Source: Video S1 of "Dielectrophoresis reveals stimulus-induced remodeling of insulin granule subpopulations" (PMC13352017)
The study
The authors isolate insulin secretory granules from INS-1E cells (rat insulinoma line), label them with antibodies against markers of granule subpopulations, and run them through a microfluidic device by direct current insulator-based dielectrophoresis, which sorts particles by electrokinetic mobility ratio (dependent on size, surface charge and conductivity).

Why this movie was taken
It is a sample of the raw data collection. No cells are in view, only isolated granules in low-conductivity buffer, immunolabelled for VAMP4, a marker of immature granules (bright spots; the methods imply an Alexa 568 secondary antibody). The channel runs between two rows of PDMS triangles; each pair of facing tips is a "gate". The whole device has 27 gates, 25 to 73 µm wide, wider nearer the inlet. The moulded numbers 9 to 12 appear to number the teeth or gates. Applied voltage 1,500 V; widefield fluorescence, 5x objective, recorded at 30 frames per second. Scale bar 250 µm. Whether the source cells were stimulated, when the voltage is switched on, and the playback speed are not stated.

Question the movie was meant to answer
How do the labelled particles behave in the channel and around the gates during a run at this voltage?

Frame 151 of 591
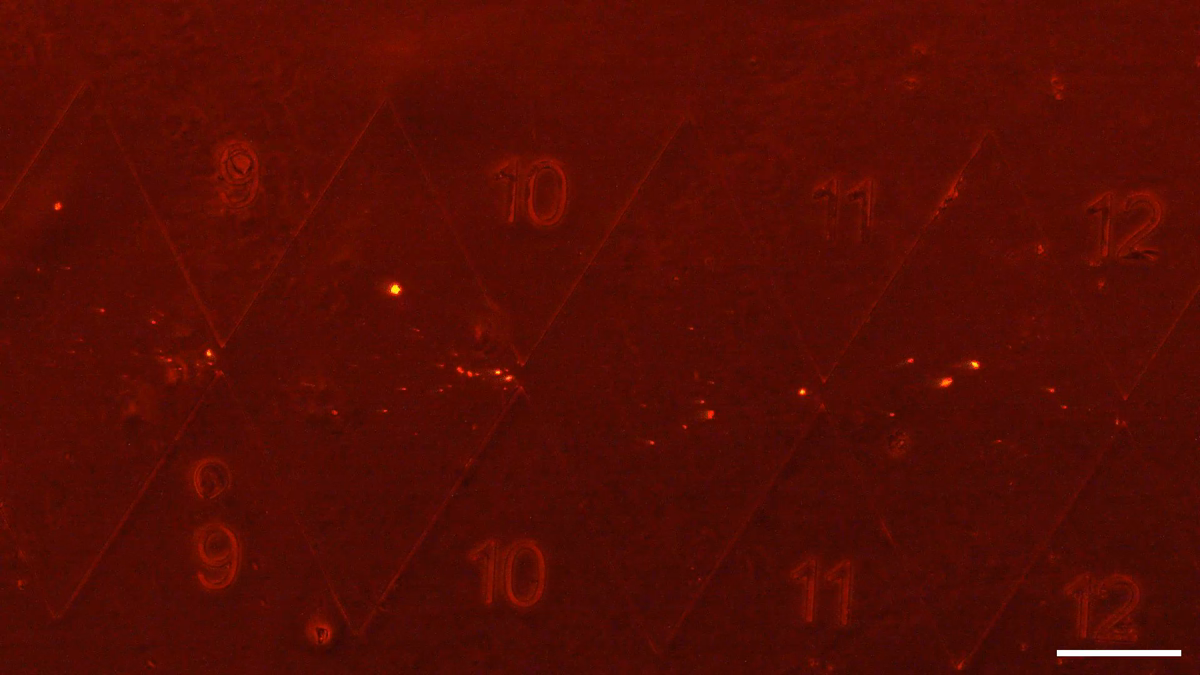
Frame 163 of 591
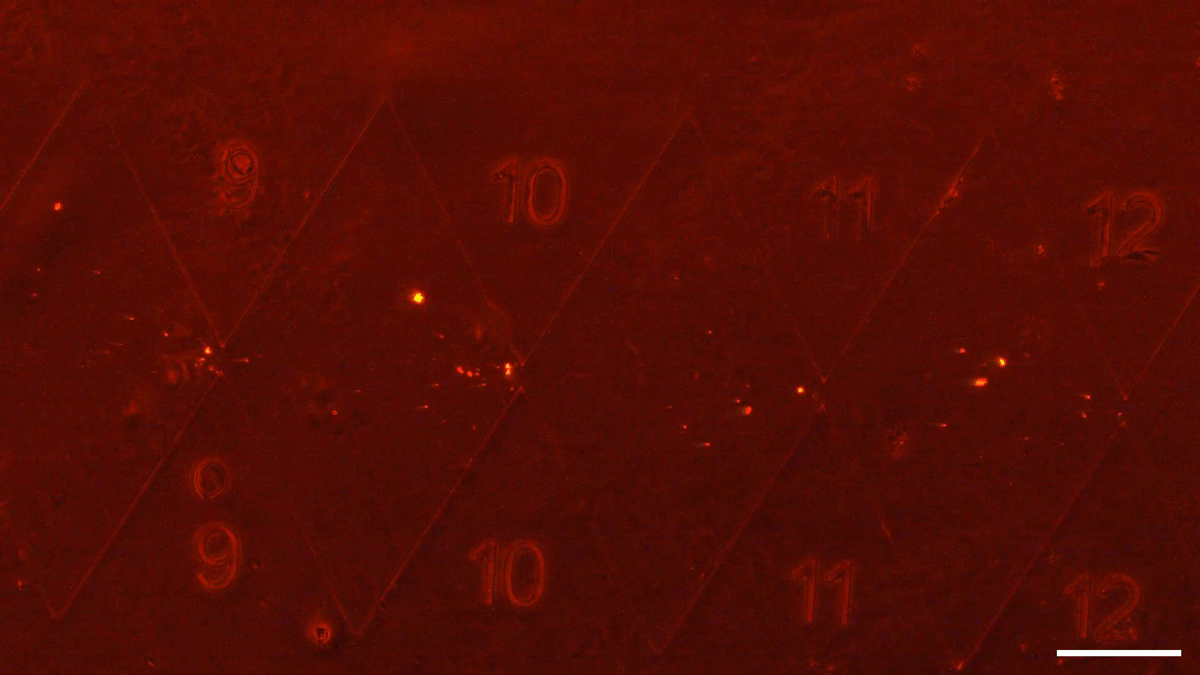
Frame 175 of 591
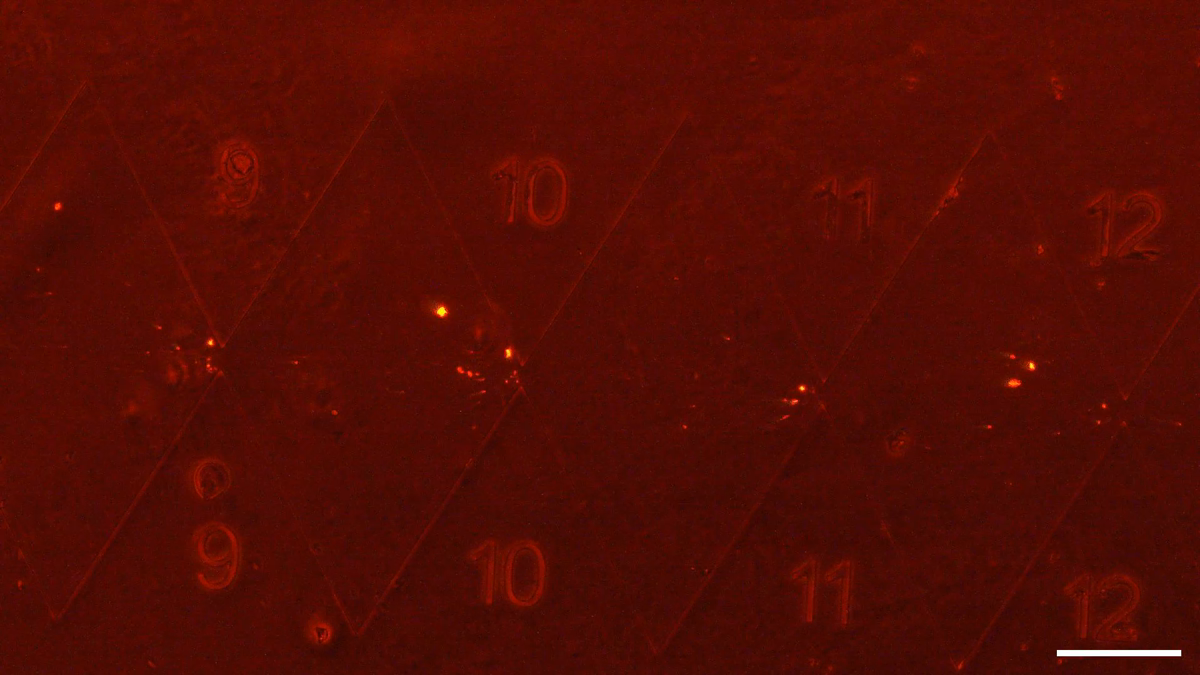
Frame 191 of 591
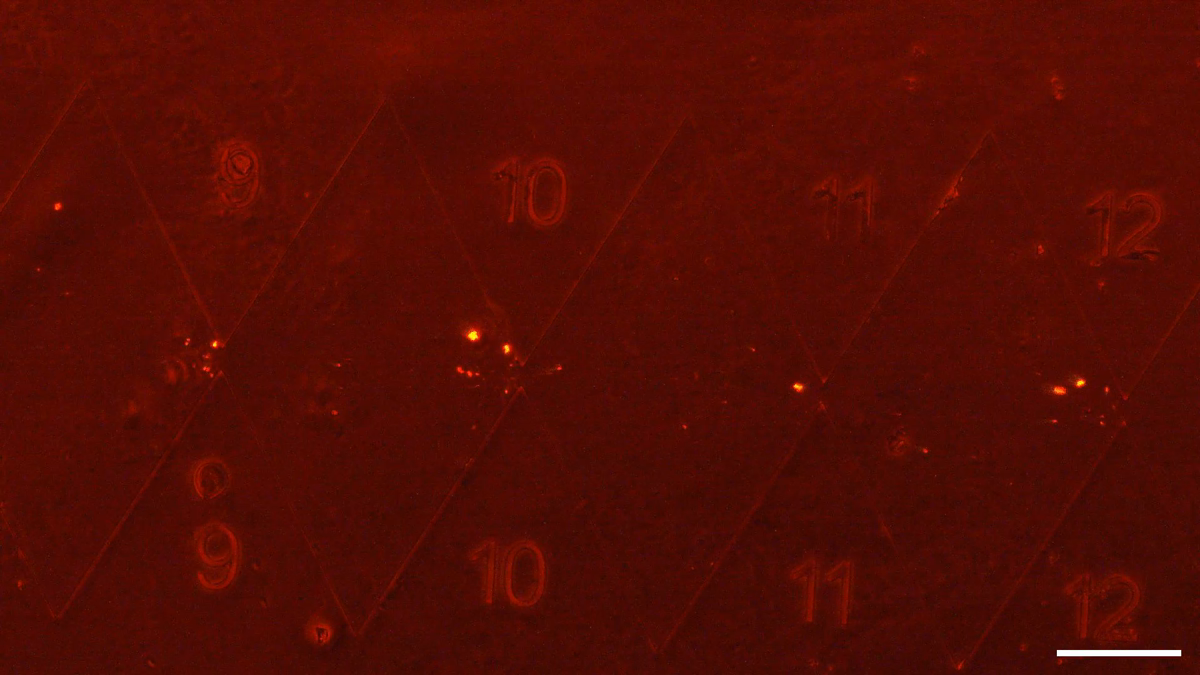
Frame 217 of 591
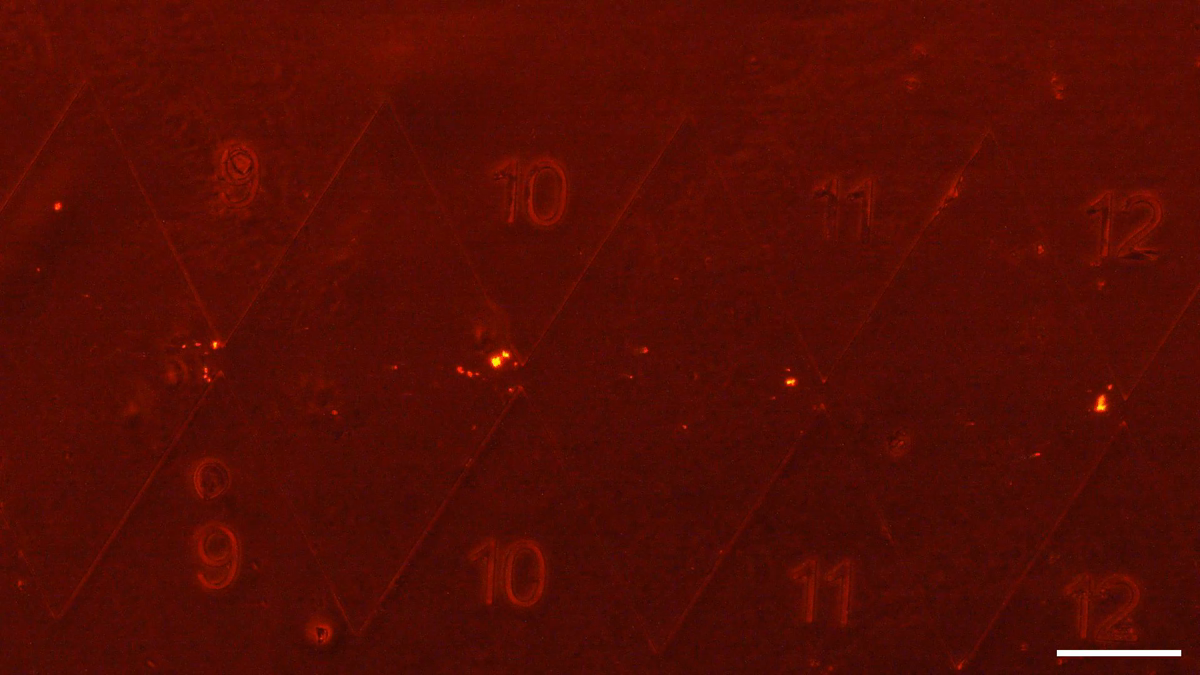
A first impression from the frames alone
Held aggregates merge from side by side across the field, where similar induced dipoles should repel. Seen: the bright pair at gate 10 lies across the channel near frames 163-169 and is nearly one spot by 175. The pair at gate 12 also lies across the channel before compacting. Established: similarly polarised particles attract along the field and repel across it, and the field here is mainly along the channel. Inference: the simple dipole attraction suggested in the notes does not readily explain this. Convergence on one point of a curved balance line, flow around the particles, unlike polarisabilities or overlap at different depths are candidates.

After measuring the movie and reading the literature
Trapped granule clumps touch, then sit crosswise
In one movie of granules held in front of narrow gates, all three clump encounters that were tracked ended with the clumps side by side across the electric field, although two of the three had met almost nose-to-tail; a curved holding line could explain this, but the cause is untested.

What the claim most needs could not be tested: clump polarisability, depth, flow around the clumps, and a bead control. No other movie exists. What follows is a count of three encounters at two gates in one recording.

The bright VAMP4-labelled spots look 8-20 µm across, far above single 200-500 nm granules, so they are probably clumps, although blur and near-saturated display inflate them (inference). The first reader saw pairs lying across the channel and apparently merging, which like induced dipoles should resist.

Seen: after contact, pairs lay across the modelled local field in 3 of 3 encounters (27 of 27 sampled frames beyond the angle where equal dipoles start to repel). But 'merge from side by side' is mostly wrong as a description of the approach. Pair A at gate 10 was last resolved at 27-34° to the field, and the follower at gate 12 at 2-13°, directions in which like dipoles attract. They swung crosswise within about four frames. The third encounter touched obliquely (52-58°), turned to 69-87°, moved apart to 18 px and then closed crosswise by about frame 281. That is the only clear crosswise closure, 1 of 3. The reader's example at frame 175 was not a completed merger: two lobes reappear at 233-273. Compaction at gate 12 may be closure, tilt or loss of material. Both tracked clumps later leave as single bodies, 2 of 2.

Inferred: clumps sit on a curved holding line. In 18 of 27 samples the pair lies within 20° of the modelled line, and single clumps at gates 11 and 12 wander along it, but the fit at gate 10 is poor. A simulation with only the trap and hard contact gives near end-on contact and then a crosswise pair. Against it, adding dipoles with a polarisation factor of 0.05 or more yields a chain along the field instead; pair B drew apart as if repelled; and rigid spheres cannot explain the closure. Weak polarisation, or holding by nonlinear electrophoresis as published for other particles, would ease the first problem; neither was measured. Flow coupling remains an open rival.

The source paper uses the movie only to define capture, and Figure 2 and Figures S1-S2 show no pairs. The nearest opened paper, PMC6187325, predicts chains parallel to a uniform field; arc-shaped trapping is also in print. What is left is a small new case: three pairs that sat crosswise at a constriction, cause untested.

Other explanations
Flow around held clumps (hydrodynamic or electro-osmotic): untested; could give the turn and the closure of B; about 20% as main cause.
Overlap in projection or tilt: shown for A at about 175 (it re-resolves); possible for C; against it, 2 of 2 clumps leave as one body, which common drift with no adhesion could partly mimic over about 40 frames; about 15%.
Opposite polarisabilities, which attract crosswise (PMC6190311): both members are held at nearly the same place, hard to square with opposite signs (inference); about 5%.
Pairs really aligned with the curved local field: 0 of 27 post-contact samples fit (58-88° off), within a 2D model; under 5%.

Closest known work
Nearest opened: PMC6187325 (passages): simulated DC pair; side-by-side particles repel, and starts in range end in a chain parallel to the field. Differs: uniform field, no trap.
PMC6190311 (opened, passages): similar particles chain along the field, dissimilar across it; called well known.
PMC11349295 (opened, passages): same device type with insulin vesicles; captured vesicles form a 'characteristic arc'. No pair behaviour in the passages read.
PMC13208963 (opened, passages): arc-like capture zone from tips to centreline. No pair behaviour in the passages read.
PMC8227112 (opened, passages): DC trapping mainly electroosmosis plus linear and nonlinear electrophoresis; post arrays, other particles.
PMC7570478 (opened, passages): review, pearl chains in electrode systems.
Left as new: only the description of 3 clump pairs sitting across the field at a DC constriction; the arc-shaped trap and the dipole rule are both known.

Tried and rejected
Drift: none; no repeated frames by frame differences. Automatic tracks collapse onto one peak after contact (A from 154, C from 208), so finer peaks were used. Static spots failed as a size and noise reference because passing particles changed them; there is thus no clean noise estimate for clump size. Intensity is a false-colour sum near saturation, only a rough check. Dipole attraction alone gives a chain along the field, not crosswise pairs. Field curvature does not rescue the dipole rule.

